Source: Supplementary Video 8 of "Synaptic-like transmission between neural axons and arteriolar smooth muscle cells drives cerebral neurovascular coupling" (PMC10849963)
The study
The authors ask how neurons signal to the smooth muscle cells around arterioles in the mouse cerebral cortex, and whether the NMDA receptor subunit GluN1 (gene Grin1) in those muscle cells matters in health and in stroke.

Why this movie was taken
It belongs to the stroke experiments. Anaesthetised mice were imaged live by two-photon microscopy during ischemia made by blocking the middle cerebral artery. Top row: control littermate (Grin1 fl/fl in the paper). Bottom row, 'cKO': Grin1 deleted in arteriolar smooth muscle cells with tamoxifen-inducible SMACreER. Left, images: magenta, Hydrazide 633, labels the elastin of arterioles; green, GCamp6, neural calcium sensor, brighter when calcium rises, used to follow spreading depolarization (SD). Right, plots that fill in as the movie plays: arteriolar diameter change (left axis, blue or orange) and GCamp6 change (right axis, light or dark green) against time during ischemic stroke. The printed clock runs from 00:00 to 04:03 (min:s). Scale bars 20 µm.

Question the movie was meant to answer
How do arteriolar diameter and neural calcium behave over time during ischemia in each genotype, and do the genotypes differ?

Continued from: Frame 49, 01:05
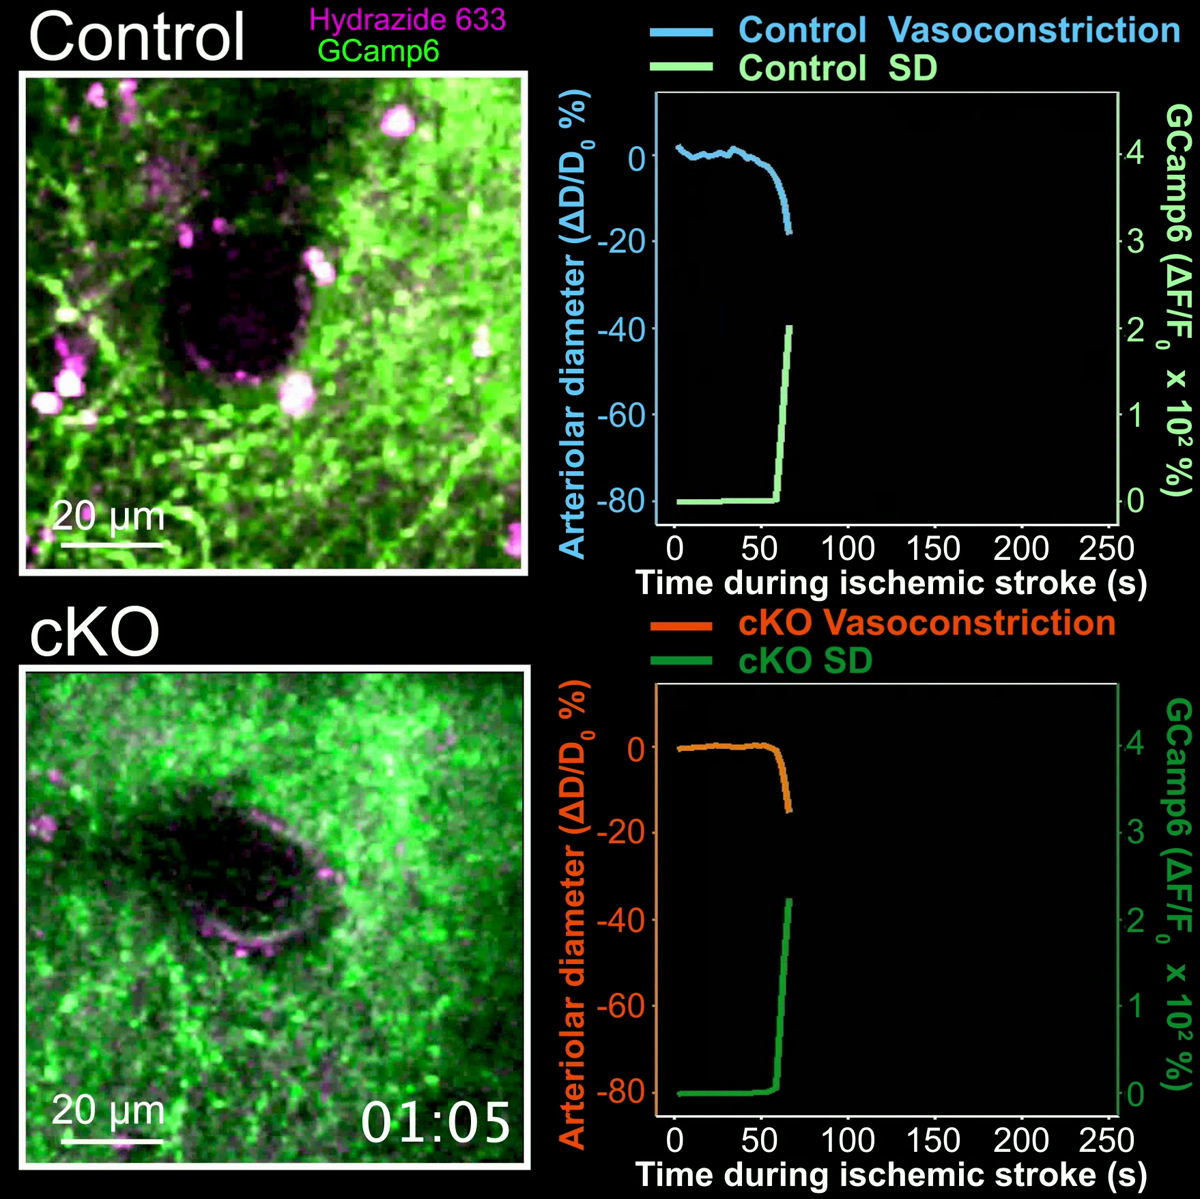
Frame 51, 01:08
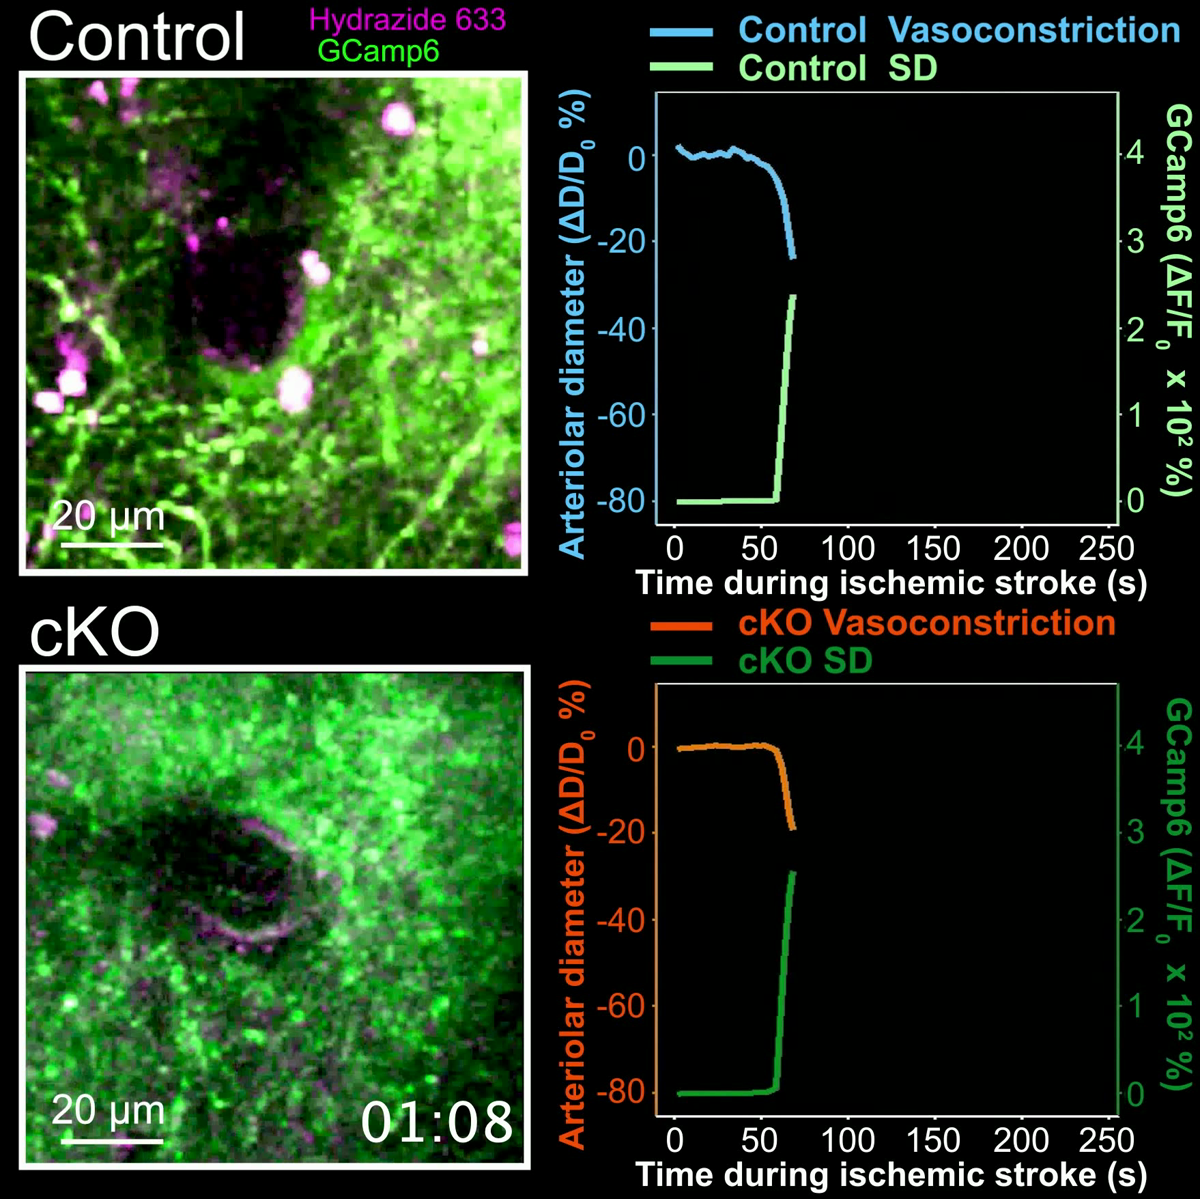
Smooth muscle in both arterioles keeps contracting at nearly the same pace. Control elastin narrows from about 24 to 20.5 µm and cKO from about 23 to 20 µm, so the walls hardly differ, while the traces fall to roughly −24% and −19%. A gap of about 5 plotted points would fit glutamate acting through muscle GluN1 adding to a shared, probably potassium-driven contraction, but one small step in one vessel per genotype cannot show it.

Calcium-loaded tissue now presses against the control elastin as a bright band between the wall and the large deposit. The deposit itself is dragged about 1 µm toward the vessel, less than the wall retreats, so surrounding tissue is pulled inward and probably also swells into the space. In cKO one side of the arc instead retracts from the neuropil and leaves a dim rim, perhaps perivascular space.

Neuropil in both images has dimmed slightly from its brightest, by less than a tenth, although the smoothed traces still climb to about 235% in control and 255% in cKO. Neurons remain heavily calcium-loaded, and with similar surges in both tissues, a smaller one does not explain the cKO response.

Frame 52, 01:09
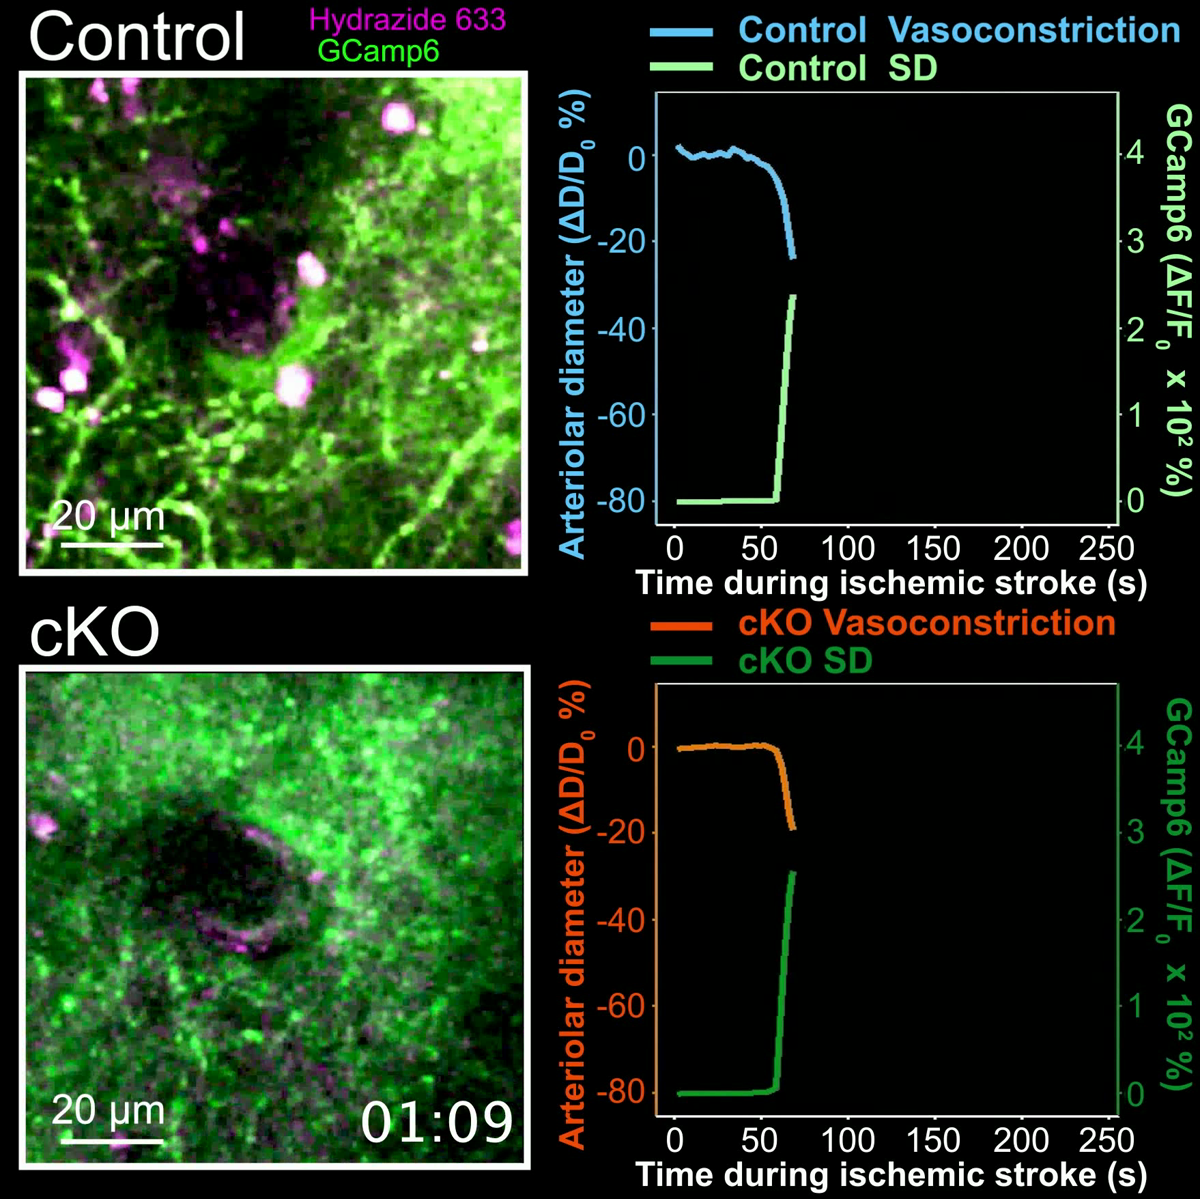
Smooth muscle in both arterioles is contracting at its fastest pace so far. In this one-second step the control elastin closes from about 20.5 to 15 µm, drawing in from both sides, and the cKO chord falls from about 20 to 17 µm. Control is now visibly ahead, at about 45% below its starting width against about one third in cKO, the first step in which the walls themselves separate the genotypes. That would fit glutamate acting on muscle GluN1 adding force to a contraction both vessels share.

The band of GCamp6-bright tissue outside the control wall widens as the wall retreats. It is smoother than the granular neuropil beyond it, so it may be swollen or compressed tissue, or neuropil brought in from another depth. Faint Hydrazide signal now speckles the control profile, possibly because the shrinking wall folds or tilts into the focal plane.

The plots have not advanced, so this change is not in the traces yet. Neuropil dims by roughly a tenth of its peak in both tissues while the constant strands and deposits do not, so calcium is probably starting to clear, although acid or swelling could also dim the sensor.

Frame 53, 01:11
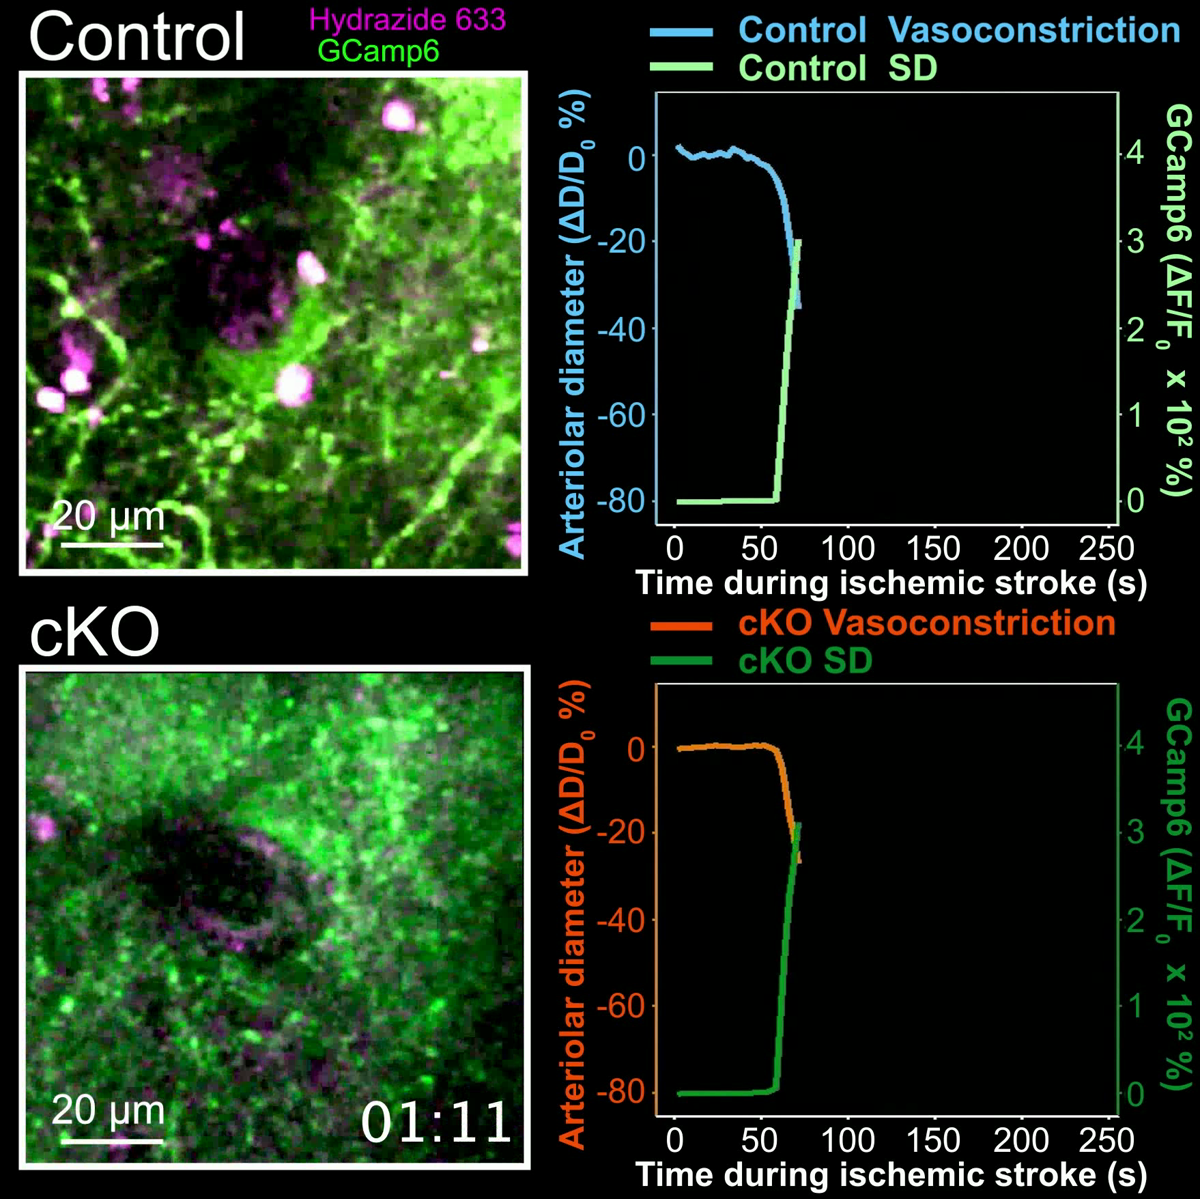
Smooth muscle in both arterioles is still contracting, and the control stays ahead. Control diameter drops about 11 points to roughly −35% and cKO about 8 points to −27%, widening the plotted gap from about 5 to 8 points. The elastin is further along than these smoothed values: control walls are now about 13 µm apart, half their starting width, while the cKO chord has slowed and stands near 16 µm around a narrower but open lumen. In control, the speckled elastin draws in and the GCamp6-bright band beside it thickens.

Most of the contraction so far still occurs without muscle GluN1, perhaps through potassium-driven calcium entry. The growing difference fits added drive from glutamate on control muscle, though these two vessels alone cannot establish that.

The plotted neural calcium reaches about 300% in control and 310% in cKO, but the neuropil is dimming evenly in both images, to about three quarters of its brightest. The trace thus lags the tissue, and neurons are probably already clearing calcium while the muscle contracts.

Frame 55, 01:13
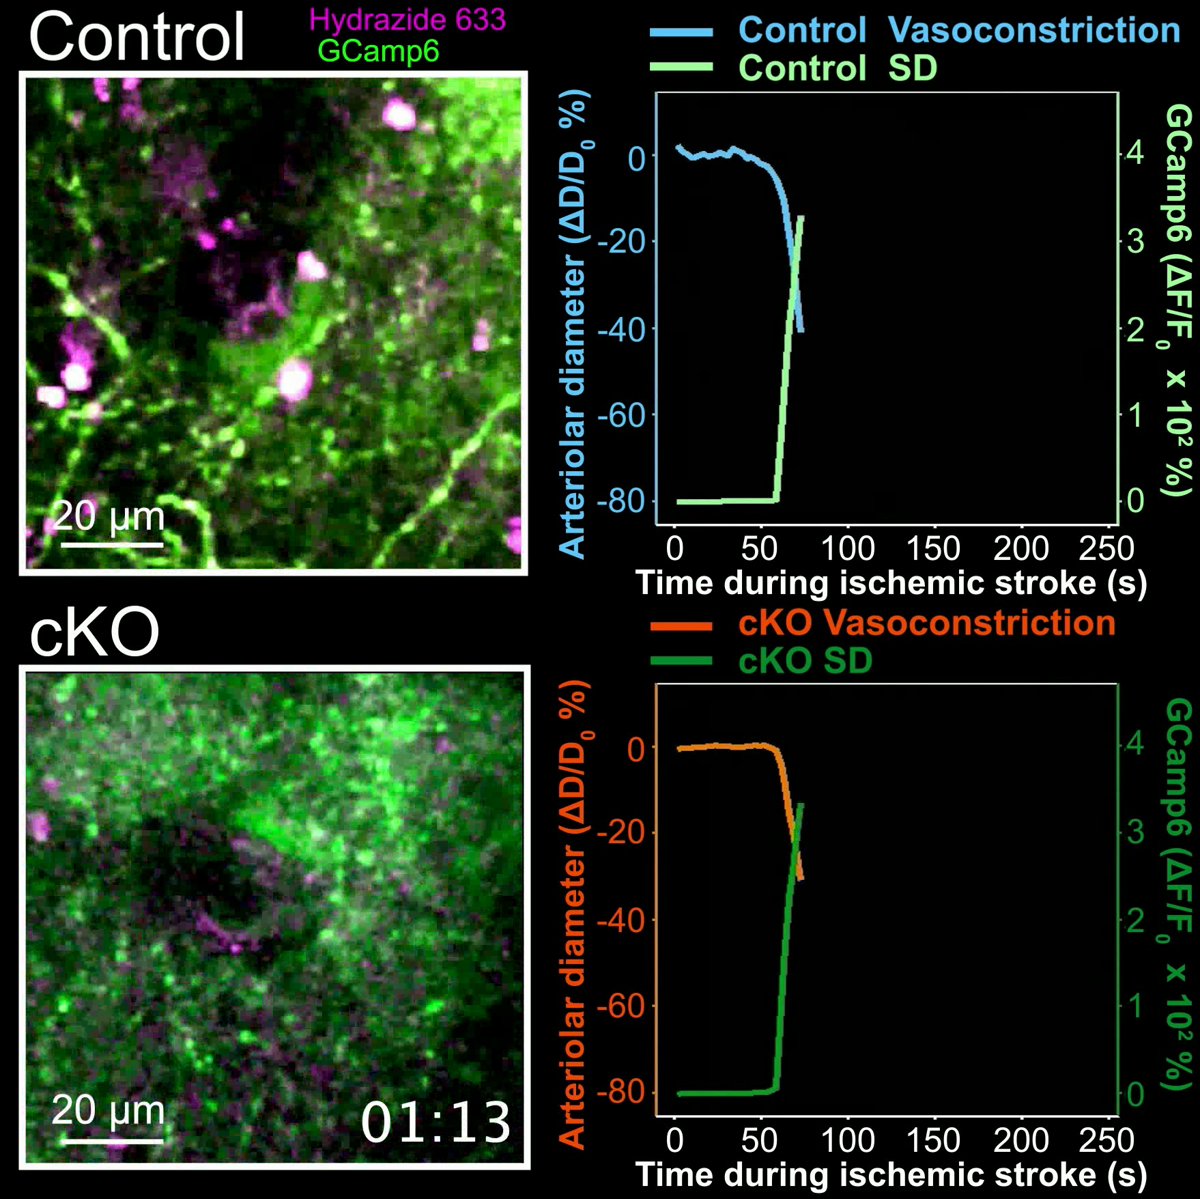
Smooth muscle in both arterioles has completed most of its closure, with the control vessel much narrower. Control diameter reads about −40% and cKO about −30%, and the elastin has gone further, to about 11 µm in control and 14 µm in cKO, roughly 59% and 43% below their starting widths. The difference fits glutamate acting on muscle GluN1 to deepen a contraction that both vessels share. Neural calcium is nearly matched, so a weaker SD does not explain the milder cKO response.

In control, the speckled Hydrazide signal gathers into a small, uneven ring, then a looped fragment. Elastin cannot shorten actively, so the contracting muscle is probably buckling it into folds; this makes noise less likely as the source of the speckle, although a shift in focal plane could contribute. A smooth, GCamp6-bright crescent fills the space the wall has vacated. The cKO elastin keeps a broader, fainter arc around a lumen that remains open.

The traces show neural calcium near 325% and 330%, but neuropil in both images has already lost about a third of its peak brightness, so calcium is probably falling in both tissues at a similar rate.

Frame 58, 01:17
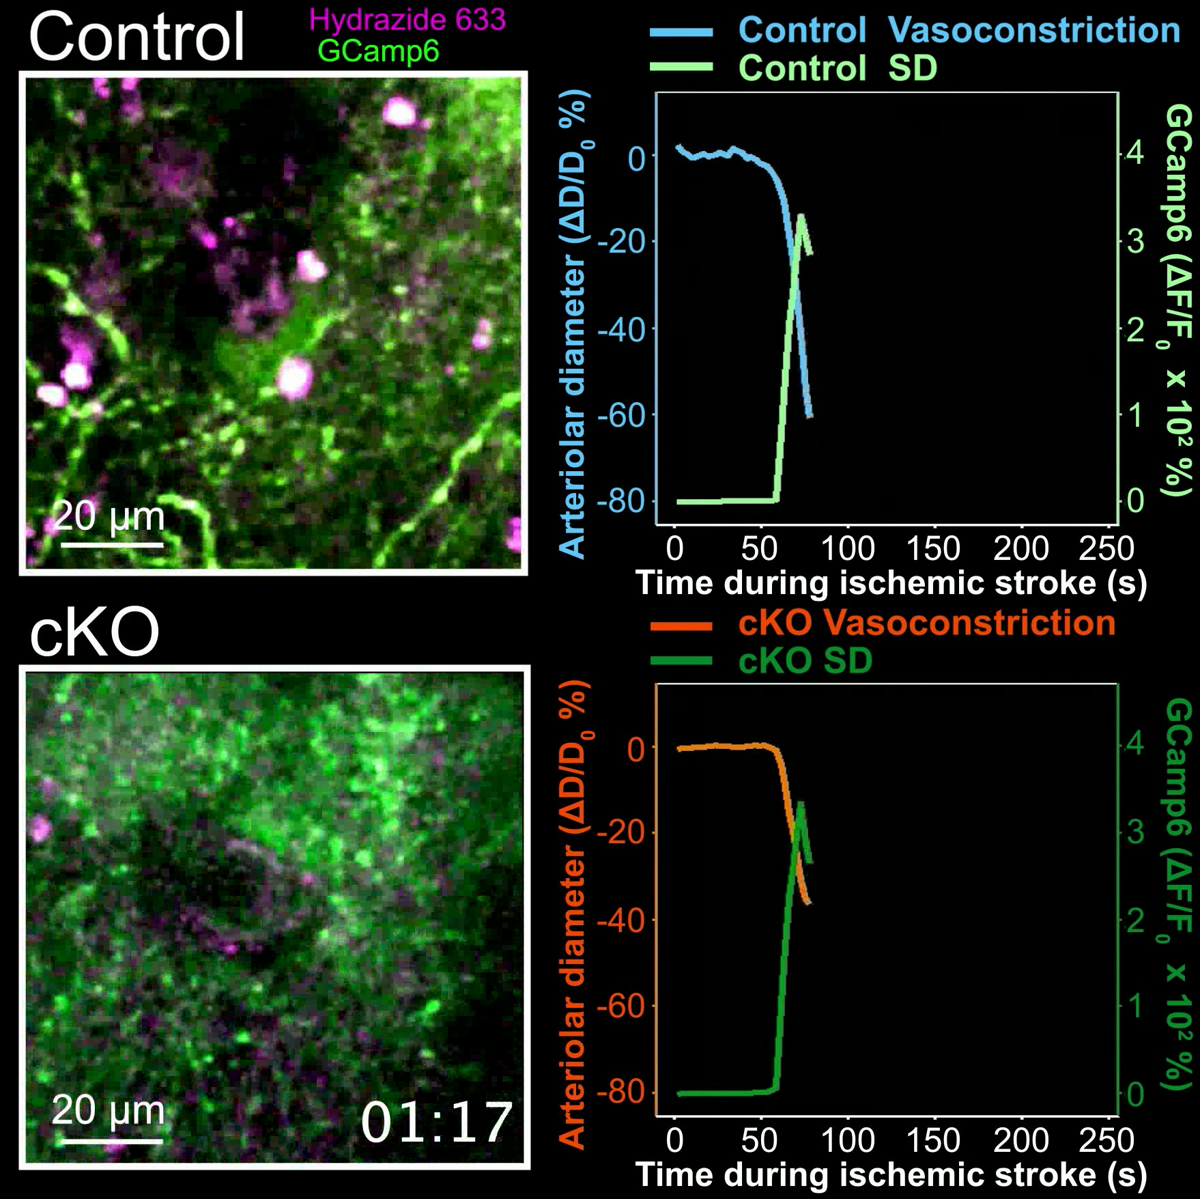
The genotypes now separate clearly: control smooth muscle tightens further while cKO muscle has stopped narrowing. Control diameter drops about 20 points in its trace to roughly −60%, and cKO about 6 points to −36%, with a flattening slope, so the plotted gap jumps from about 10 to 24 points. The elastin changes less abruptly: the control loop tightens from about 11 to 8.5 µm and the cKO arc stays near 14 µm, so part of the plotted jump is the smoothed trace catching up. This still fits a shared contraction, perhaps driven by potassium, carried deeper where glutamate can keep calcium entering through muscle GluN1. Because resistance depends steeply on radius, the plotted values would leave about 3% of baseline conductance in control and 17% in cKO, if they represent the lumen.

Control elastin remains bunched into a small, uneven loop, while the faint cKO arc still borders an open lumen.

The neural calcium trace has peaked near 330% in both and fallen to about 285% in control and 265% in cKO; neuropil in the images is down to little more than half its brightest. Partial calcium clearance is likely, though acidosis or swelling could also dim GCamp6. Control constriction therefore deepens while neural calcium declines.

